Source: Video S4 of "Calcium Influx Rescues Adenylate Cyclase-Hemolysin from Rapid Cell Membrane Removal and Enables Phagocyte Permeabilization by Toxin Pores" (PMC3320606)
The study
The authors add fluorescently labelled, enzymatically inactive versions of CyaA (toxoids) to living phagocytes and follow how the proteins are handled at the cell membrane and by endocytosis. CyaA binds the surface receptor CD11b/CD18.

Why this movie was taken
J774A.1 mouse macrophages received a 1:1 mix (5 µg/ml) of two toxoids at 37°C. One is dCyaA (frame label CyaA-MalE-OVA-AC−), which lets calcium into cells, labelled with Alexa Fluor 488. The other is dCyaA-KP (label CyaA-MalE-OVA-E570K+E581P-AC−), a double mutant that cannot conduct calcium, labelled with Dyomics 647. The colours are not stated; presumably green is dCyaA, red is dCyaA-KP and yellow is overlap. Single panel, live fluorescence imaging with a 60× oil objective, 20 frames. The printed clock runs from 3.6 to 20.0 min, apparently counted from toxoid addition, about 0.9 min per frame if evenly spaced. No scale bar is visible.

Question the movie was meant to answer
When both toxoids are present together, where is each one located on or in the cells, and does this change over time?

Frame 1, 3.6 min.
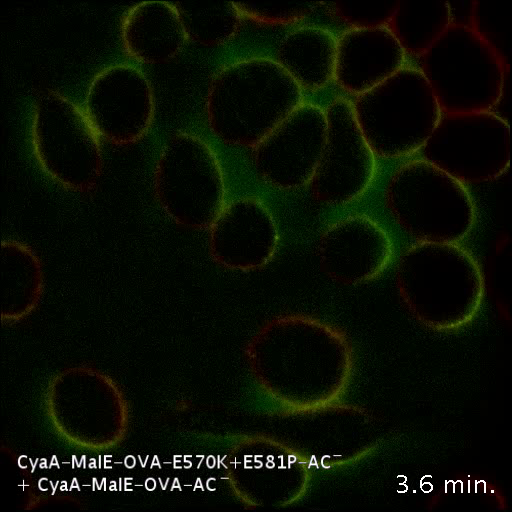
These J774A.1 macrophages carry the integrin CD11b/CD18 (complement receptor 3), which *Bordetella* CyaA uses to dock on phagocytes. The native toxin then inserts into the plasma membrane and delivers its adenylate cyclase domain, which turns cytosolic ATP into cAMP; it can also form small cation-selective pores. Both toxoids here lack cyclase activity, so cAMP poisoning is removed. In earlier work the E570K+E581P mutant bound CD11b-bearing cells almost normally but admitted no calcium, formed no pores and did not translocate its enzyme domain, so calcium is not its only defect. There, calcium entry led to calpain cleavage of talin and moved the toxin-receptor complex into lipid rafts, and calcium-deficient mutants could be rescued by ionomycin or by another CyaA protein on the same cell (PMC2869314). Because both proteins share each cell here, the mixture can show whether calcium let in by dCyaA also changes how the cell handles the mutant.

At 3.6 min the macrophages are in the binding stage: both toxoids line their surfaces, overlapping along much of many outlines, while the interiors stay dark with no clear endocytic vesicles. Diffuse dCyaA signal between cells probably reflects unbound protein or out-of-focus membrane. dCyaA-KP prevails in one crowded corner, but dCyaA background also falls to nothing along that edge, so uneven illumination is the likely cause. The two labels dominate different sides of some cells, in different directions on different cells; out-of-focus signal could do this, so I would not infer separate membrane domains.

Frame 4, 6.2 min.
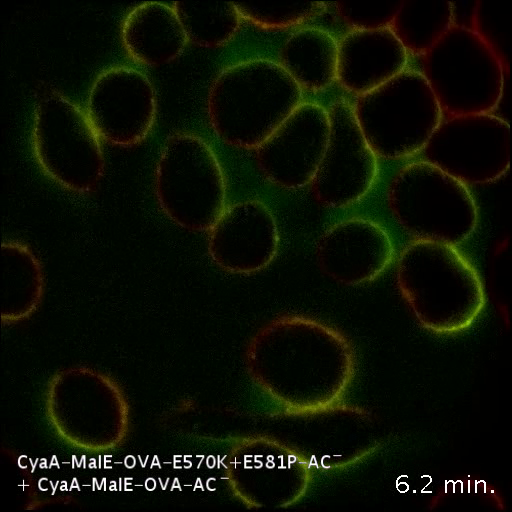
The macrophages are still loading both toxoids onto the plasma membrane: between 3.6 and 6.2 min their outlines brighten by about a third for dCyaA-KP and a fifth for dCyaA, as expected if binding to CD11b/CD18 continues. No cell has clear labelled vesicles inside, so endocytosis is not yet visible.

One macrophage at the cluster's edge also remodels its surface. It is still round at 4.5 min, elongates by 5.4 min, and by 6.2 min has a flattened, angular outer flank and a shallow indentation opposite. Its outer membrane brightens in both labels, with dCyaA more prominent, while dCyaA-KP strengthens at the indentation. Cortical actomyosin is probably reshaping this cell, and membrane folding could concentrate bound toxoid without new binding. Calcium admitted by dCyaA might drive this, but its neighbours received the same mixture and stayed smooth, so ordinary motility or a local focus change is equally possible. The side-to-side label bias persists elsewhere, giving no sign that the toxoids are newly separating.

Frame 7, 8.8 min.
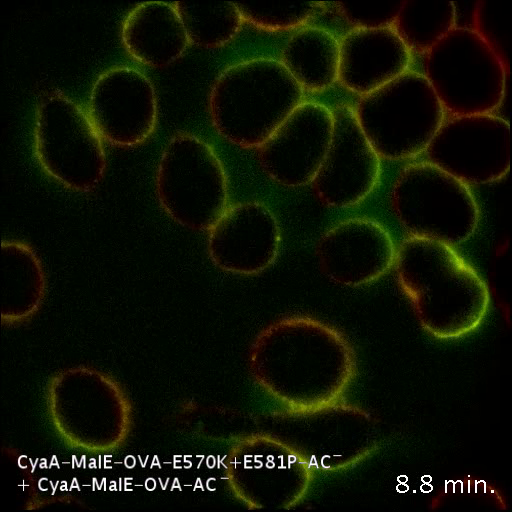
The elongating macrophage is probably dividing: it now pinches at its waist from both sides. The shallow indentation seen earlier deepens, and a second one forms directly opposite between about 7 and 8.8 min, giving two rounded lobes, one roughly 1.4 times larger than the other in this plane. The cytoplasm between them is still dark and open. Paired ingression after elongation fits anaphase followed by cytokinesis, in which an equatorial actomyosin ring draws the membrane inward, although without a DNA marker I cannot confirm chromosome separation. This revises my earlier reading: ordinary motility and a focus change now look unlikely, and calcium from dCyaA need not be the trigger.

Both toxoids are carried inward with the furrowing membrane and brighten there, probably because the membrane folds and gathers. dCyaA-KP is relatively stronger on one furrow face and dCyaA on the other, resembling the side bias of neighbouring cells rather than sorting by the furrow.

The non-dividing macrophages keep brightening at their edges in both labels, so binding probably continues. A few faint spots sit on the outlines, but no clear vesicles appear inside.

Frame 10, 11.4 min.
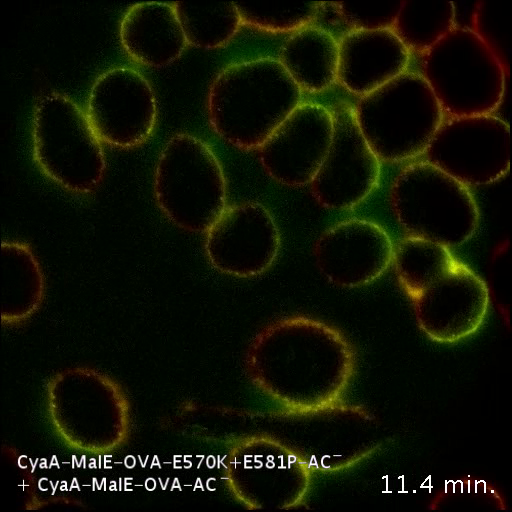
The dividing macrophage drives its furrow through most of its waist, which strengthens the cytokinesis reading. The waist narrows fastest up to about 10.5 min, then changes little as the two lobes round up into daughter-like bodies, one smaller in this plane. The gap between them, dark and open at 8.8 min, is crossed by faint signal of both toxoids by 9.7 min and more by 11.4 min. Because the cytoplasm is unlabelled, this signal most likely comes from furrow membrane now meeting in, or slanting through, the focal plane. A thin cytoplasmic bridge could persist above or below, so I cannot claim separation. Both toxoids collect as bright wedges at the two furrow edges, most simply because two membranes lie back to back there. The old side bias persists, with dCyaA stronger at one wedge and dCyaA-KP at the other.

The more relevant change for toxoid handling is subtler: several non-dividing macrophages now have beaded rather than smooth outlines, with small spots on or just inside the membrane. These may be receptor-toxoid clusters or early endocytic pits, though membrane ruffles could look similar. Many look mixed, so there is no clear sorting of the two toxoids, and the deeper cytoplasm still lacks distinct vesicles.

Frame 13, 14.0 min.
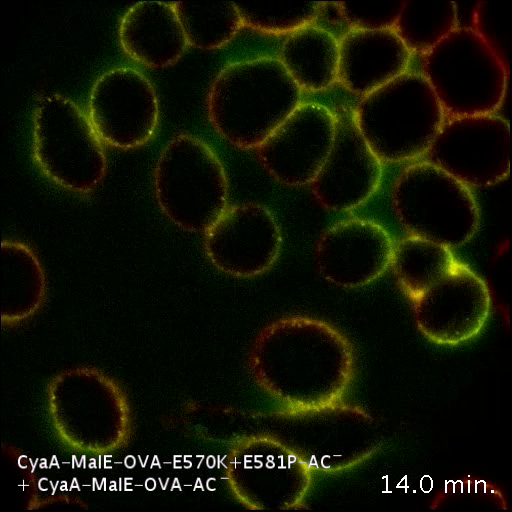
The macrophages are gathering part of their surface-bound toxoid into small clusters, while most of it stays at the plasma membrane. The beading noted earlier builds gradually, and by 14.0 min several non-dividing cells have more distinct spots along otherwise continuous outlines. Most spots look mixed at the colour detail this recording preserves, so dCyaA and dCyaA-KP probably share receptor clusters or early endocytic pits, although nearby membrane folds could also merge the signals. A few faint spots lie just inside the larger daughter's membrane and may be early vesicles, but the deeper cytoplasm remains dark.

The mutant does not behave this way on its own. In the companion recording of macrophages given dCyaA-KP alone (Video S2), bright vesicle-like spots are already scattered through many cell bodies by this time. Here the mutant stays at the surface with dCyaA, which fits calcium admitted by dCyaA imposing a common fate on both. Those cells were flatter and the mutant carried the other dye, so the comparison is not exact.

The dividing macrophage has slowed: its daughters round slightly and both furrow wedges persist. The labelled band between them keeps brightening, so furrow membrane is probably still gathering there; abscission cannot be seen.

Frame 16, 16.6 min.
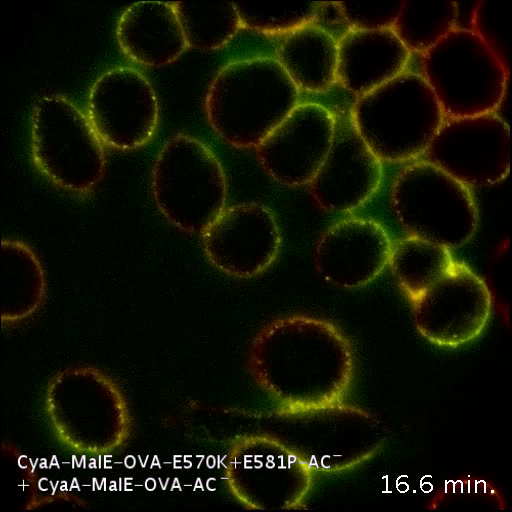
The macrophages continue to cluster surface-bound toxoid, and a few may be starting to take it up, but slowly. In the cell beside the dividing pair, a distinct mixed spot that emerged on the membrane at about 13 min stays in place and has nearly doubled in brightness by 16.6 min, while small dots lie just inside its opposite edge. Similar dots line the neighbouring cell above the pair and the larger daughter, where one drifts from inside the rim toward the membrane. Dots inside the outlines are more numerous than at 14.0 min, yet they stay in the peripheral rim, so they could be early endosomes or pits still open to the outside.

Most spots carry both labels, and the outlines remain continuous and still brighten slightly, so binding at least keeps pace with any uptake. The mutant shows no faster departure than dCyaA. Calcium admitted by dCyaA may be restraining uptake of both. Against a simple rule, other work with enzymatically active toxin found that calcium entry promoted rapid internalisation of toxin and integrin in macrophages (PMC3044178), so the effect of calcium may depend on the toxin form and conditions.

The daughters keep their furrow wedges, and the labelled band between them strengthens further, with abscission not resolvable.

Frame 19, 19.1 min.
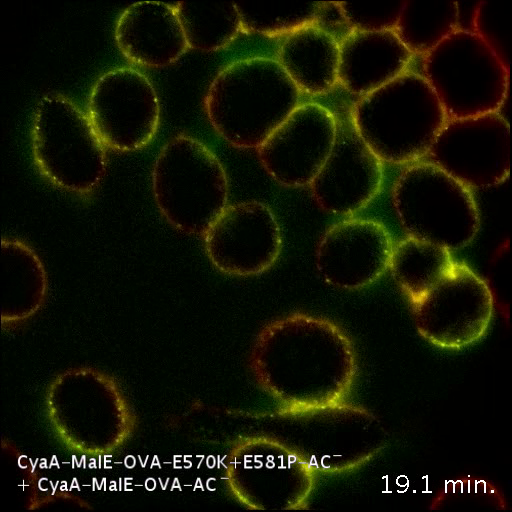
The macrophages keep both toxoids mainly at the plasma membrane, and their surface clusters persist without building into a deep internal pool. In the cell beside the dividing pair, the distinct spot at the membrane stays bright and in place to 19.1 min, about 6 min after it emerged, while a few spots become clearer on its opposite edge. A dot just inside the larger daughter's rim lies at the outline by 18.3 min rather than moving deeper. This weakens my suggestion that uptake was starting: these look more like long-lived surface clusters or stalled pits than vesicles on their way in, although other, fainter dots change from frame to frame and could be leaving the focal plane.

Most outlines still carry both labels, and dCyaA-KP has not visibly been lost ahead of dCyaA. Binding seems close to balance, because the outlines now brighten little. Retention of both fits calcium admitted by dCyaA slowing uptake cell-wide, but calcium is not reported here.

The daughters barely change in shape. Their wedges remain, and the band between them brightens to about 18 min and then levels off, as if furrow membrane there has stopped accumulating label; abscission is not visible.

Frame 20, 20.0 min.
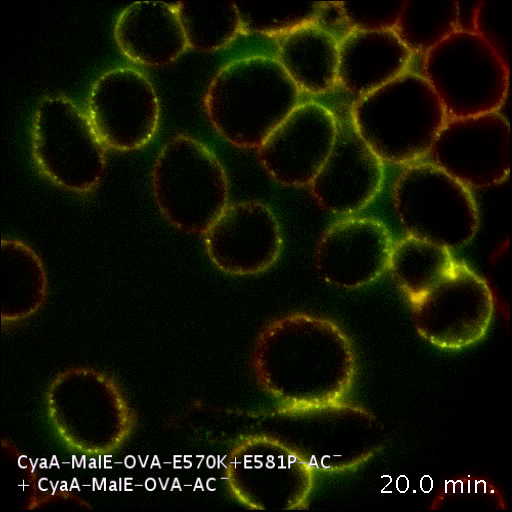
The macrophages end the recording with both toxoids still mainly at the plasma membrane, and the last 0.9 min brings no new phase. Surface spots look crisper in many cells at once, but the final image is sharper and grainier everywhere, including empty background, so this says nothing about clustering. The spots stay on or just inside the outlines, and the deeper cytoplasm remains free of a distinct vesicle pool.

Over the whole movie the outlines roughly double in dCyaA-KP and gain about 70% in dCyaA, while going from fairly smooth to beaded and mostly mixed, without the mutant visibly leaving first. Macrophages given dCyaA-KP alone (Video S2) are filled with vesicle-like spots by 20 min, whereas with ionomycin (Video S3) the mutant stays largely at the cell edge in beads and patches, as dCyaA alone does (Video S1). Together these support calcium admitted by dCyaA holding the mutant at the surface, probably by altering receptor-complex mobility or uptake, although cell shape and dye differ between recordings and the mechanism is not seen here.

The daughters keep both furrow wedges and the labelled band between them, and abscission remains unseen.

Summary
*Bordetella* CyaA docks on macrophages through CD11b/CD18 and inserts into the plasma membrane. Without cyclase activity, these toxoids cannot poison the cell with cAMP; dCyaA admits calcium, whereas dCyaA-KP binds but admits none and, in earlier work, also formed no pores (PMC2869314). At 3.6 min both already line the macrophages in fairly smooth outlines around dark interiors. By 20.0 min the outlines have roughly doubled in dCyaA-KP and gained about 70% in dCyaA, mostly before 14 min, probably through continued binding. From about 11.4 min they become beaded, and by 14.0–20.0 min many cells carry small, mostly mixed spots on or just inside the membrane. These could be receptor clusters, pits or early endosomes. The clearest one stays at the membrane from about 13 min to the end, and no deep vesicle pool builds up, so net uptake visible in this plane is small. Calcium admitted by dCyaA probably restrains uptake of the mutant, but this is inferred. Meanwhile one macrophage elongates by about 5.4 min, furrows by 8.8 min and forms two unequal rounded lobes by 11.4 min, probably through cytokinesis. Bright wedges mark its furrow, and the gap between them fills with labelled membrane until about 18 min, with no visible abscission.

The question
Both toxoids stay mainly at the plasma membrane from 3.6 to 20.0 min, overlapping along much of the outlines. Their distribution changes from smooth (3.6 and 8.8 min) to beaded (14.0, 16.6 and 20.0 min), with most spots carrying both labels as far as the colour detail allows. A few dots lie just inside the rim, but neither toxoid visibly accumulates deeper, and dCyaA-KP does not leave ahead of dCyaA. The movie answers location and timing fairly clearly at whole-cell scale, but only partly for the peripheral spots, whose surface or endosomal identity is unresolved. It cannot by itself show that dCyaA changes the mutant's fate. The companion recordings supply the comparison: dCyaA-KP alone enters vesicle-like spots throughout the cells by 14–20 min (Video S2), but stays largely at the edge with the calcium ionophore ionomycin (Video S3), as dCyaA alone does (Video S1). So dCyaA probably keeps the mutant at the surface through calcium. Different dyes and flatter cells in Video S2 limit the comparison, and calcium was not imaged.

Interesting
1. One macrophage furrows while carrying both toxoids, suggesting that their binding does not block ingression. I am fairly confident of cytokinesis, but not of a normal outcome, since abscission is unseen. DNA and tubulin markers, longer imaging and untreated controls would test this.

2. Toxoid signal concentrates in the furrow wedges, and the gap between them goes from dark at 8.8 min to clearly labelled, rising much faster than other outlines. Apposed furrow membranes are the likeliest cause; receptor trapping by cortical actomyosin is possible but less certain. A lipid dye and labelled CD11b, imaged in three dimensions, would show whether toxoid rises beyond membrane amount.

3. Mixed spots appear in many macrophages over similar times and can last for minutes. They could be stalled pits or raft patches: in earlier work calcium-admitting CyaA forms patches with a raft marker, whereas this mutant alone stays diffuse (PMC2869314). I am confident that beading increases, but unsure of its cause. Calcium's role is also disputed, since active toxin was reported to enter macrophages in a calcium-dependent way (PMC3044178). Clathrin and raft markers, a surface quench or acid wash, and the mixture without external calcium would separate these.

